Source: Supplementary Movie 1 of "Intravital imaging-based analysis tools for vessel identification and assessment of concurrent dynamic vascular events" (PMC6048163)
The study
The authors image blood vessels in the ear skin of living, anaesthetised mice by laser scanning microscopy, inject substances into the dermis through a very fine glass capillary, and develop image analysis to tell vessel types apart and follow their behaviour over time.

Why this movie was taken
It follows dermal vessels when VEGFA (vascular endothelial growth factor A) is injected through a glass capillary (tip below 1 µm) inserted in the superficial ear dermis. The mouse is presumably wild-type C57BL/6J; the movie description does not say. Two tracers were put into the circulation through the tail vein: 2000 kDa FITC-dextran (green) and the smaller 70 kDa TRITC-Ficoll (red); both together look yellow. Cyan is Alexa633 dye mixed with the VEGFA. Red blood cells are unlabelled, and slow scanning distorts their images. Single panel, 5 s per frame; stated recording duration 35 min, although this file's 371 frames would cover about 31 min. No clock or scale bar is visible in the two frames seen; the injection time is not marked in them.

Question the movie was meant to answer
How do the vessels and the two circulating tracers behave over time around a VEGFA injection, and where?

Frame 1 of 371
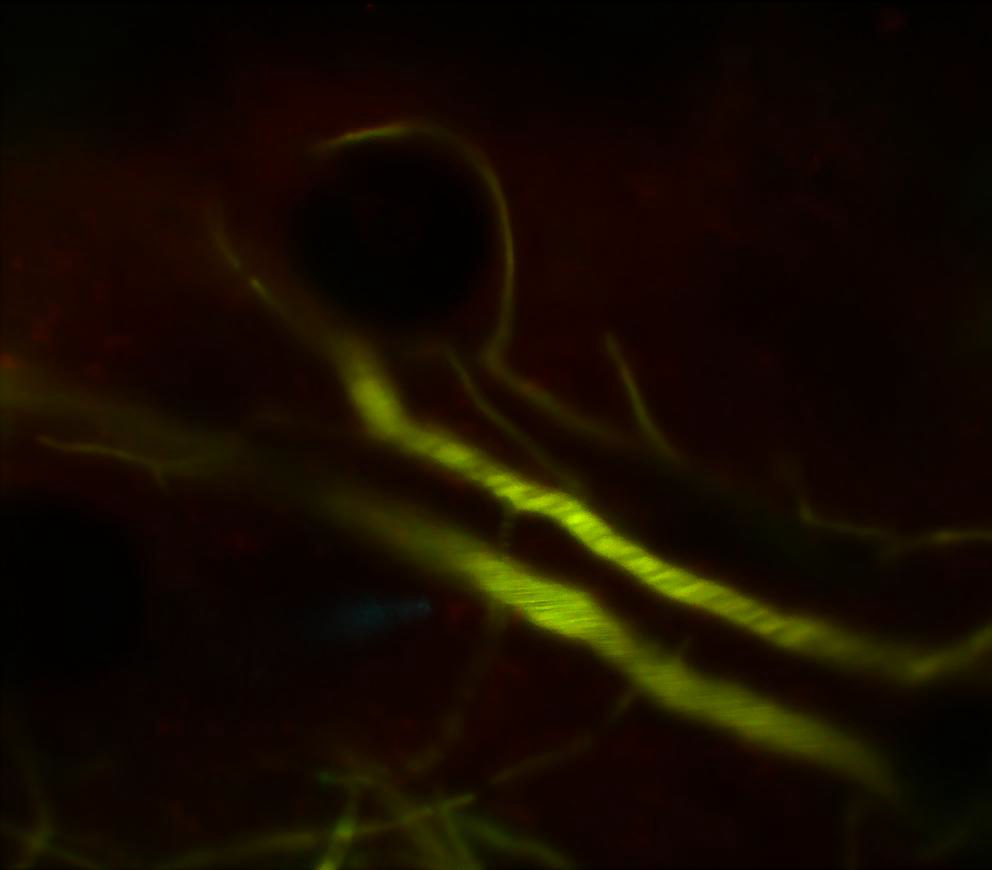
The dermal vessels of this mouse ear form a closed barrier around flowing blood, and the experiment is about to test that barrier with VEGFA. Endothelial cells line each vessel and are sealed to one another by junctions containing VE-cadherin. In other work, VEGFA acting through VEGFR2 loosens these junctions. In mouse ear skin the arterioles resist such leakage and the venular side yields, in step with falling Claudin5 along the vessel tree [PMC9348850]. The paired tracers add a size test: 70 kDa Ficoll should cross small gaps more readily than 2000 kDa dextran.

For now the barrier holds. Both tracers fill the same lumens with sharp edges, and the surrounding dermis carries only a faint haze on the Ficoll channel, either slight baseline escape or autofluorescence. Blood is flowing, because unlabelled red cells exclude tracer and are sheared by the scan into bands in the narrower main vessel and fine, flatter streaks in the wider one beside it. The wider vessel's red cells are therefore faster, so this is probably an arteriole and its venule, although flow direction is unresolved.

Fine capillaries branch nearby, one curving around a dark, unperfused round structure, probably a hair follicle. Another leaves the narrower vessel at its bend and appears to continue past the wider vessel, close to the injection tip, down to deeper capillaries. The tip lies in the dermis beside the wider vessel, its Alexa633 still confined to the glass, so no VEGFA delivery is evident yet.

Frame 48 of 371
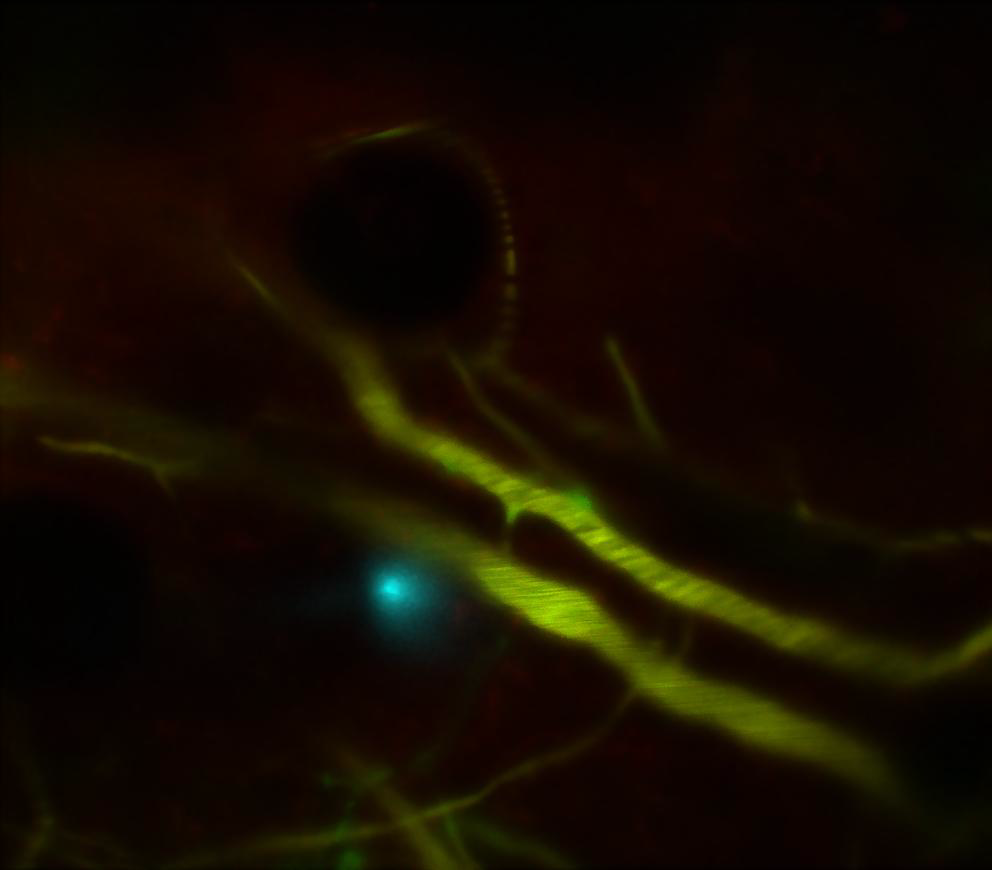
VEGFA delivery has begun, and the endothelial barrier may already be opening at a few points. Alexa633 starts to leave the tip at about 2:20, bursts out by 2:25, and stops gaining signal by about 3:00 as the solution spreads into a rounder halo. The dye is much smaller than VEGFA, which also binds matrix, so the halo does not map the growth factor exactly.

A dextran-rich spot appears on the outer bend of the narrower vessel at about 2:15, just before the visible burst. It persists and brightens, and the side-branch junction gains dextran later. This onset is too early for VEGFA from the burst to have diffused there. Earlier seepage of VEGFA, disturbance as injection began, or an existing deposit shifted into view could explain it, so the first spot alone is weak evidence for a VEGFA effect. The wider vessel lies nearer the tip yet shows no comparable wall spots, so vessel type may matter more than distance.

The capillary running past the tip loses its blood. Red cells and plasma pass along it until about 2:25, but by about 3:00 its plasma signal has nearly gone and a dextran-rich speck remains beside it. The injected fluid has probably pressed it shut or out of the focal plane. Neither main vessel clearly dilates and their flow continues, as does intermittent single-file flow around the follicle.

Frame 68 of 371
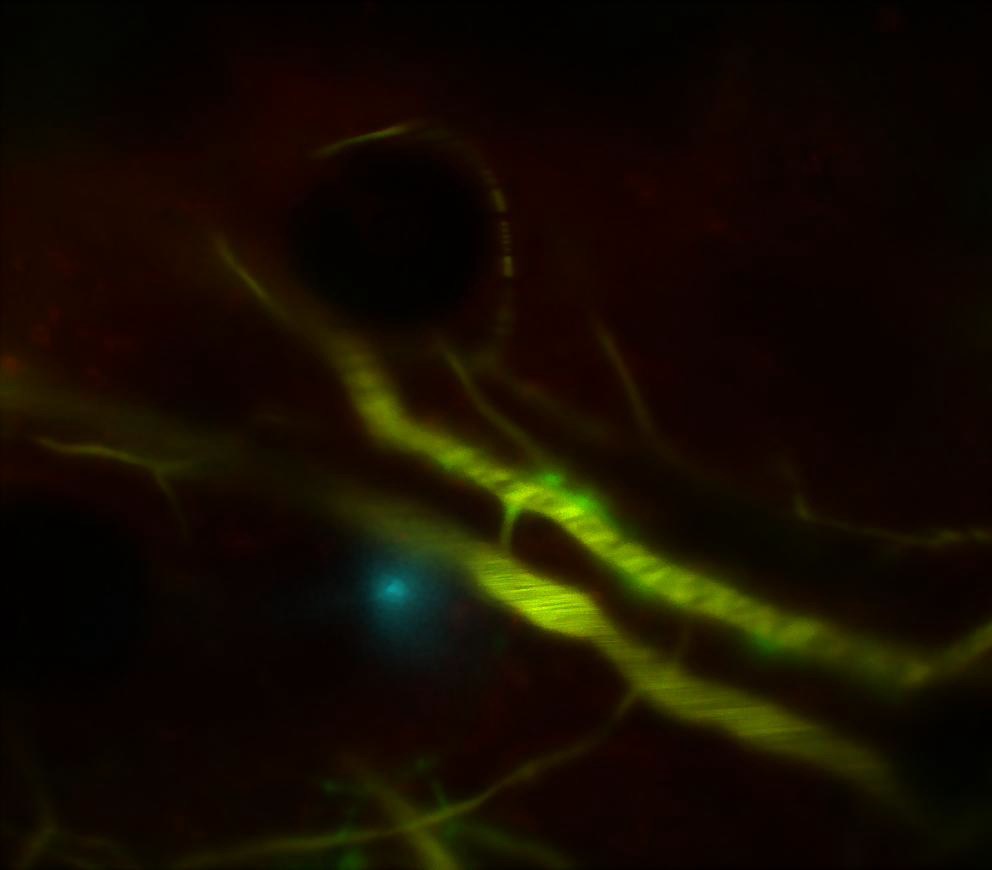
The endothelial barrier of the narrower vessel is now leaking at several sites. Between 3:55 and 5:35, dextran-rich patches grow and begin to merge along the outside of its bend, and new ones appear on both edges of the segment leading away from the follicle. When a focus shift dims the lumen at about 5:20, the patches stay bright, so this dextran probably lies outside the bloodstream, against the wall. Their spread within minutes makes pre-existing dextran-laden perivascular cells less likely.

VEGFR2 signalling is probably loosening endothelial junctions into discrete gaps wide enough for 2000 kDa dextran, which the basement membrane and surrounding matrix then slow. No Ficoll cloud appears, perhaps because Ficoll disperses too thinly to see.

The wider vessel still shows no patches despite lying nearer the tip. That fits an arteriole beside a leaking venule, since in ear skin Claudin5-rich arterioles resist VEGFA leakage in other work [PMC9348850]. The capillary past the tip remains almost empty of plasma, although its stub at the venule stays filled, so it is probably still compressed or out of plane. Meanwhile the Alexa633 core fades into a broader halo, suggesting dispersal is outpacing delivery. Red cells keep flowing in both main vessels, and any diameter change is within the focus shifts.

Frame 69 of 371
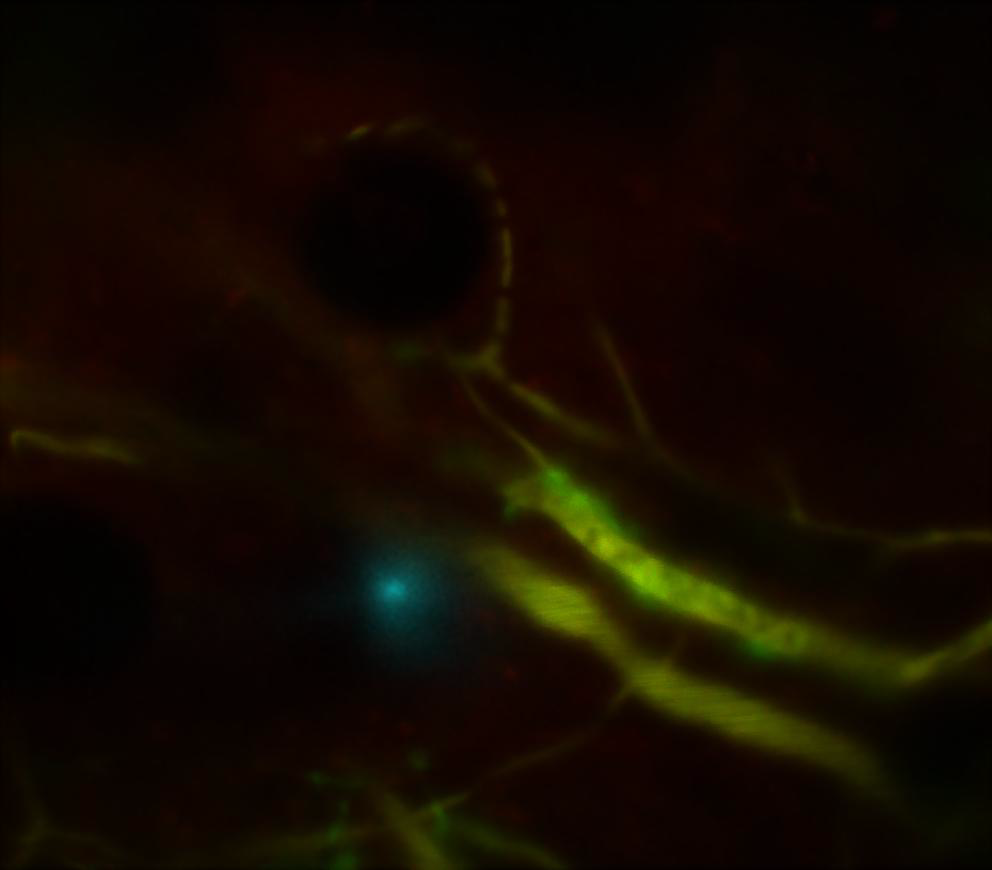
The leaking vessel has not visibly changed its barrier in these 5 s, but its blood may be moving more slowly. Red cells in the narrower vessel appeared as slanted bands and now show as small, rounded dark spots, as expected when cells barely move during the scan. In other work, plasma loss concentrates red cells and raises resistance, so leakage could slow venular flow. However, the optical plane has shifted, and cells near a vessel wall travel more slowly anyway, so one frame cannot separate these. The wider vessel keeps its fine streaks, though fainter, so its flow remains brisk.

The part of the narrower vessel nearest the follicle has not closed: it fades to a broad blur while the capillary fork beside the follicle sharpens, as a depth change would produce. Dextran persists along the bend and along the edge beyond it, supporting material held outside the lumen. Faint dextran-rich spots beside the follicle fork may be existing deposits brought into view rather than new leaks.

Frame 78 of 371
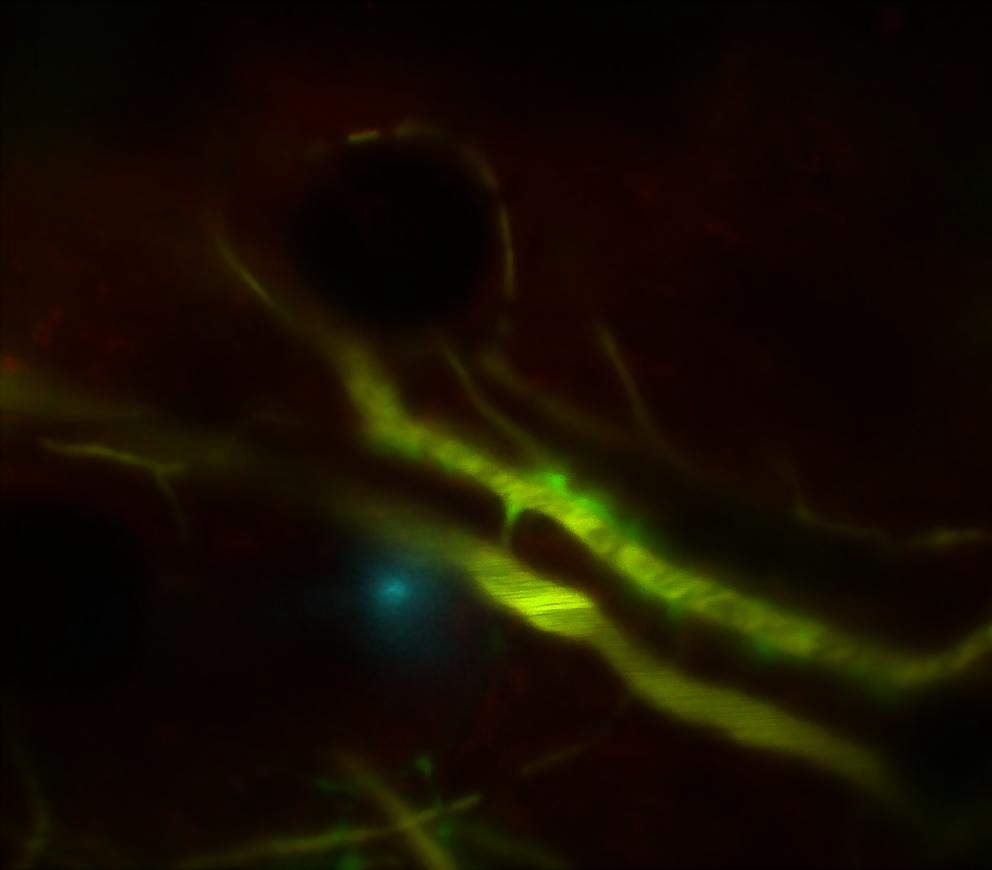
The narrower vessel is still carrying moving blood while its wall leaks, so the slowing suspected at 5:40 was not sustained. Slanted red-cell bands return by 5:50 as the segment nearest the follicle comes back into focus, and they recur through 6:25, though their shape varies. The rounded cells were more likely a brief flow fluctuation or slower cells sampled near the wall.

Leaked dextran now forms uneven clumps that project beyond the outer bend, with more at the side-branch junction and along the opposite edge farther from the follicle. The clumps stay in place while red cells pass beside them, which strengthens the case that this dextran is outside the lumen. Matrix and basement membrane are probably holding it near a few open junctions, and no broad tracer cloud forms.

The wider vessel keeps its fine streaks and has no comparable clumps, so the vessel-specific response persists. The capillary past the tip is still empty of flowing plasma. The Alexa633 core and halo fade, consistent with dispersal or weaker delivery, yet the dextran deposits remain.

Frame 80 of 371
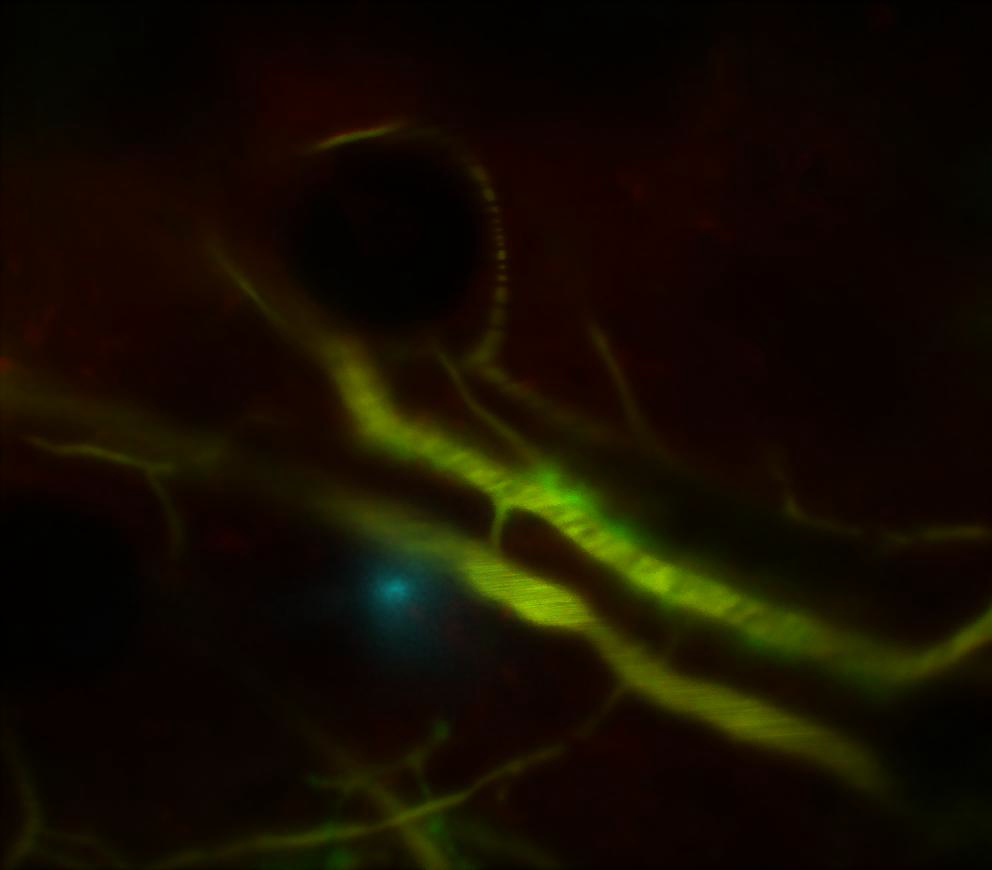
The leaking vessel has not measurably changed its barrier in these 10 s. The tissue moved briefly at 6:30, dropping the follicle side of both main vessels out of focus, and they return by 6:35 with dextran clumps still on the outer bend. The clumps look softer and the side-branch patch fainter, but the slightly different plane could explain this, so it is not evidence of clearance or resealing.

Red cells in the narrower vessel again look rounded during the shift and return to slanted bands afterward. This repeats the 5:40 episode, favouring sampling of slower cells near the wall, or a brief flow disturbance tied to the movement, over progressive slowing from plasma loss. The dextran-rich spot beside the follicle also reappears only in the shifted plane, probably an existing deposit there.

The follicle capillary carries closely spaced red cells in single file, so it remains perfused. So does a second capillary, which has run between the deeper capillaries and the wider vessel since before injection. It could be an arteriolar branch, but whether it joins that vessel or crosses it is unresolved.

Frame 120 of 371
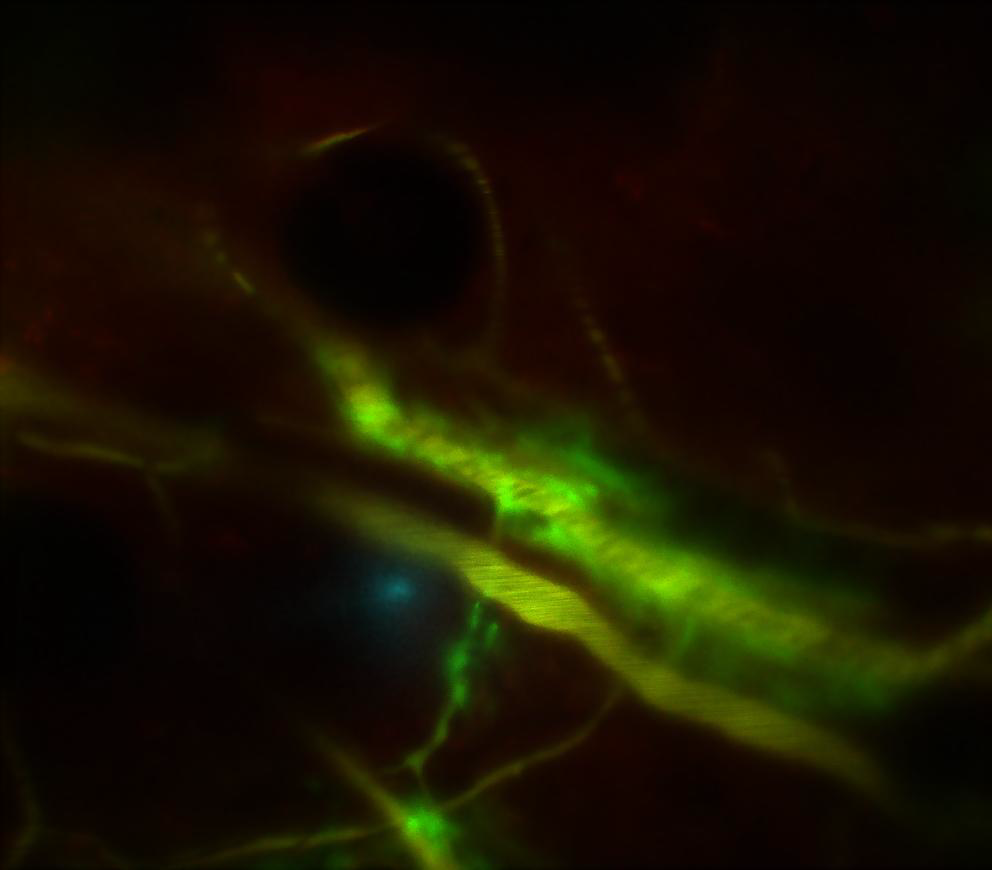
The capillary beside the tip refills with blood and promptly leaks, while the narrower vessel's leak moves from wall clumps into the dermis. That capillary carried red cells before injection and emptied as the dye burst out. Between 6:40 and 7:00, after the tissue movement at 6:30, mixed plasma refills it from the deep end and near the wider vessel, so compression has probably eased. Dextran clumps form at its end nearest the tip by about 7:05, and another grows at its deep junction. From about 9:30 its plasma column breaks up, leaving dextran beads, so perfusion is probably failing again, perhaps through plasma loss and red-cell packing.

Around the narrower vessel the clumps stay fairly local until about 7:40. From 8:15 dextran surrounds the side-branch junction and spreads from both sides of the segment leading away from the follicle, and by 9:55 it forms a broad, uneven sleeve with strands beyond the outer bend. Wall gaps probably remain open, so tracer enters faster than drainage removes it. A weaker Ficoll rise accompanies this sleeve between the two main vessels, so both tracers are escaping. Red-cell bands persist inside, so the venule stays perfused.

The wider vessel still has fine streaks and no clear clumps on its own wall, strengthening its reading as an arteriole.

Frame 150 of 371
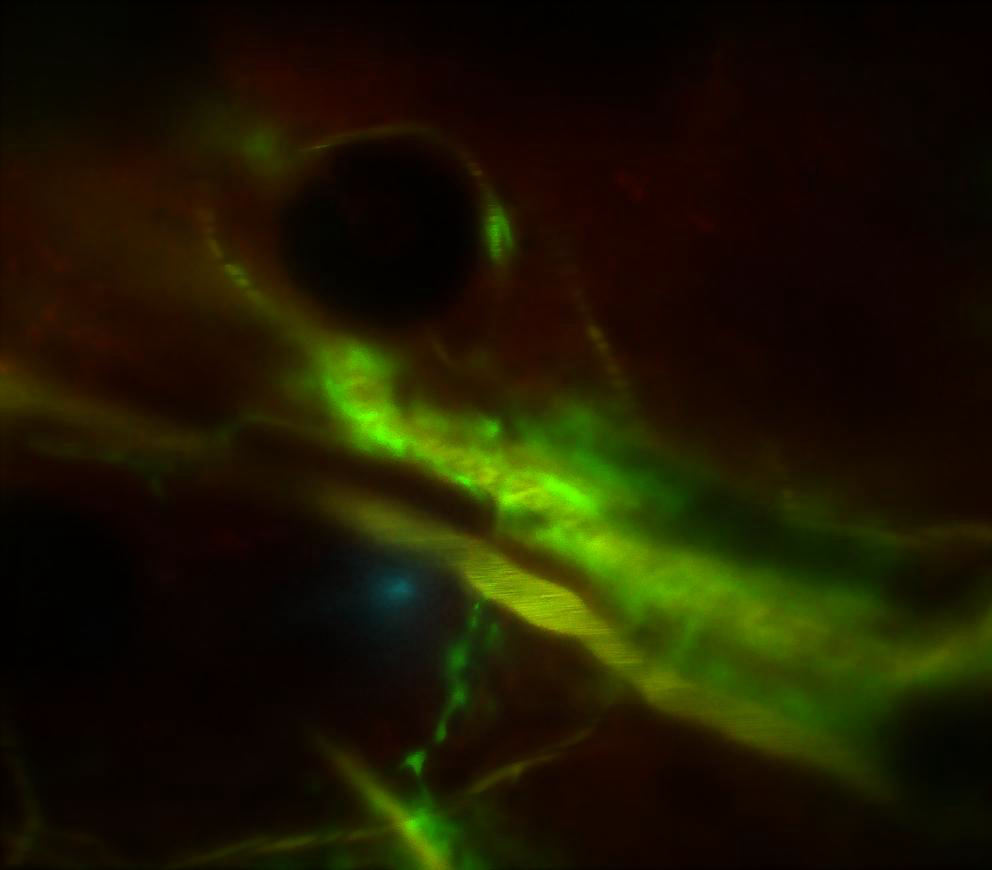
Leakage has now spread to capillaries around the hair follicle, a little over nine minutes after delivery began. The capillary on the follicle's far side looks intact through 11:35, then gains a dextran-rich clump at its wall by about 11:45 that enlarges to 12:25. A diffuse patch beyond the opposite side, barely detectable at 11:35, also strengthens. Later arrival of VEGFA at lower concentration could explain the delay, as could differing endothelial sensitivity. Beaded plasma and red-cell signal shows the follicle capillary remains perfused.

Around the venule, the sleeve broadens more gradually and reaches into the tissue separating it from the arteriole. Red-cell bands fade in the segment leading away from the follicle, probably partly from dextran glare and a slight focus change, so slower flow is unproven. Ficoll now also rises slightly in dermis well beyond the follicle where dextran has not yet arrived, as expected of the smaller tracer moving more easily through matrix.

The fine branch near the tip has lost its mixed-tracer plasma column and stays beaded with dextran alone, fitting leaked or trapped tracer with little flow. A neighbouring capillary running to the arteriole becomes patchy and faint, from reduced perfusion or depth. The arteriole itself keeps its streaks, roughly its calibre and a clump-free wall, so its barrier still appears to resist VEGFA.

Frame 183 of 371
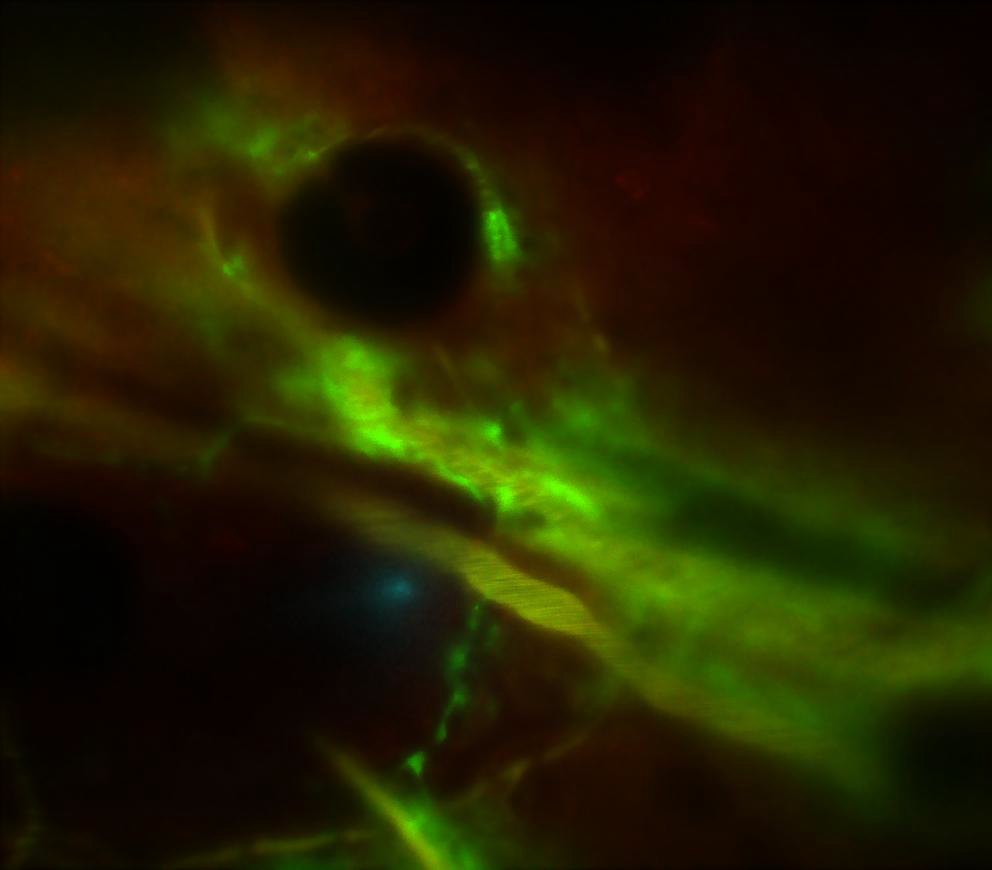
Leakage is now a sustained, spreading process along the follicle's capillaries and through the dermis, and both tracers are clearly outside the vessels. From 12:25 to 15:10 the weak patch beyond the follicle becomes a granular dextran deposit reaching the capillary wall, and the clump on the opposite side lengthens along its vessel. A smaller deposit develops on the capillary leading back toward the venule. Red cells still pass the follicle in single file around 14:15 to 14:40, so this barrier opens without stopping perfusion.

The venule's brightest clumps hold their places while the sleeve away from the follicle grows broader and more even. Dextran also advances beyond it, outlining a dark elongated zone that tracer enters poorly, probably denser tissue. Ficoll rises across much of the dermis around the follicle and reaches farther than dextran. Plasma signal in the arteriole does not rise meanwhile, so out-of-focus vessels cannot easily account for this, and escaped Ficoll is the better reading.

The arteriole keeps its streaks and clump-free wall; its dimmer end away from the tip is probably leaving focus. The beads in the branch near the tip barely move, consistent with trapped dextran.

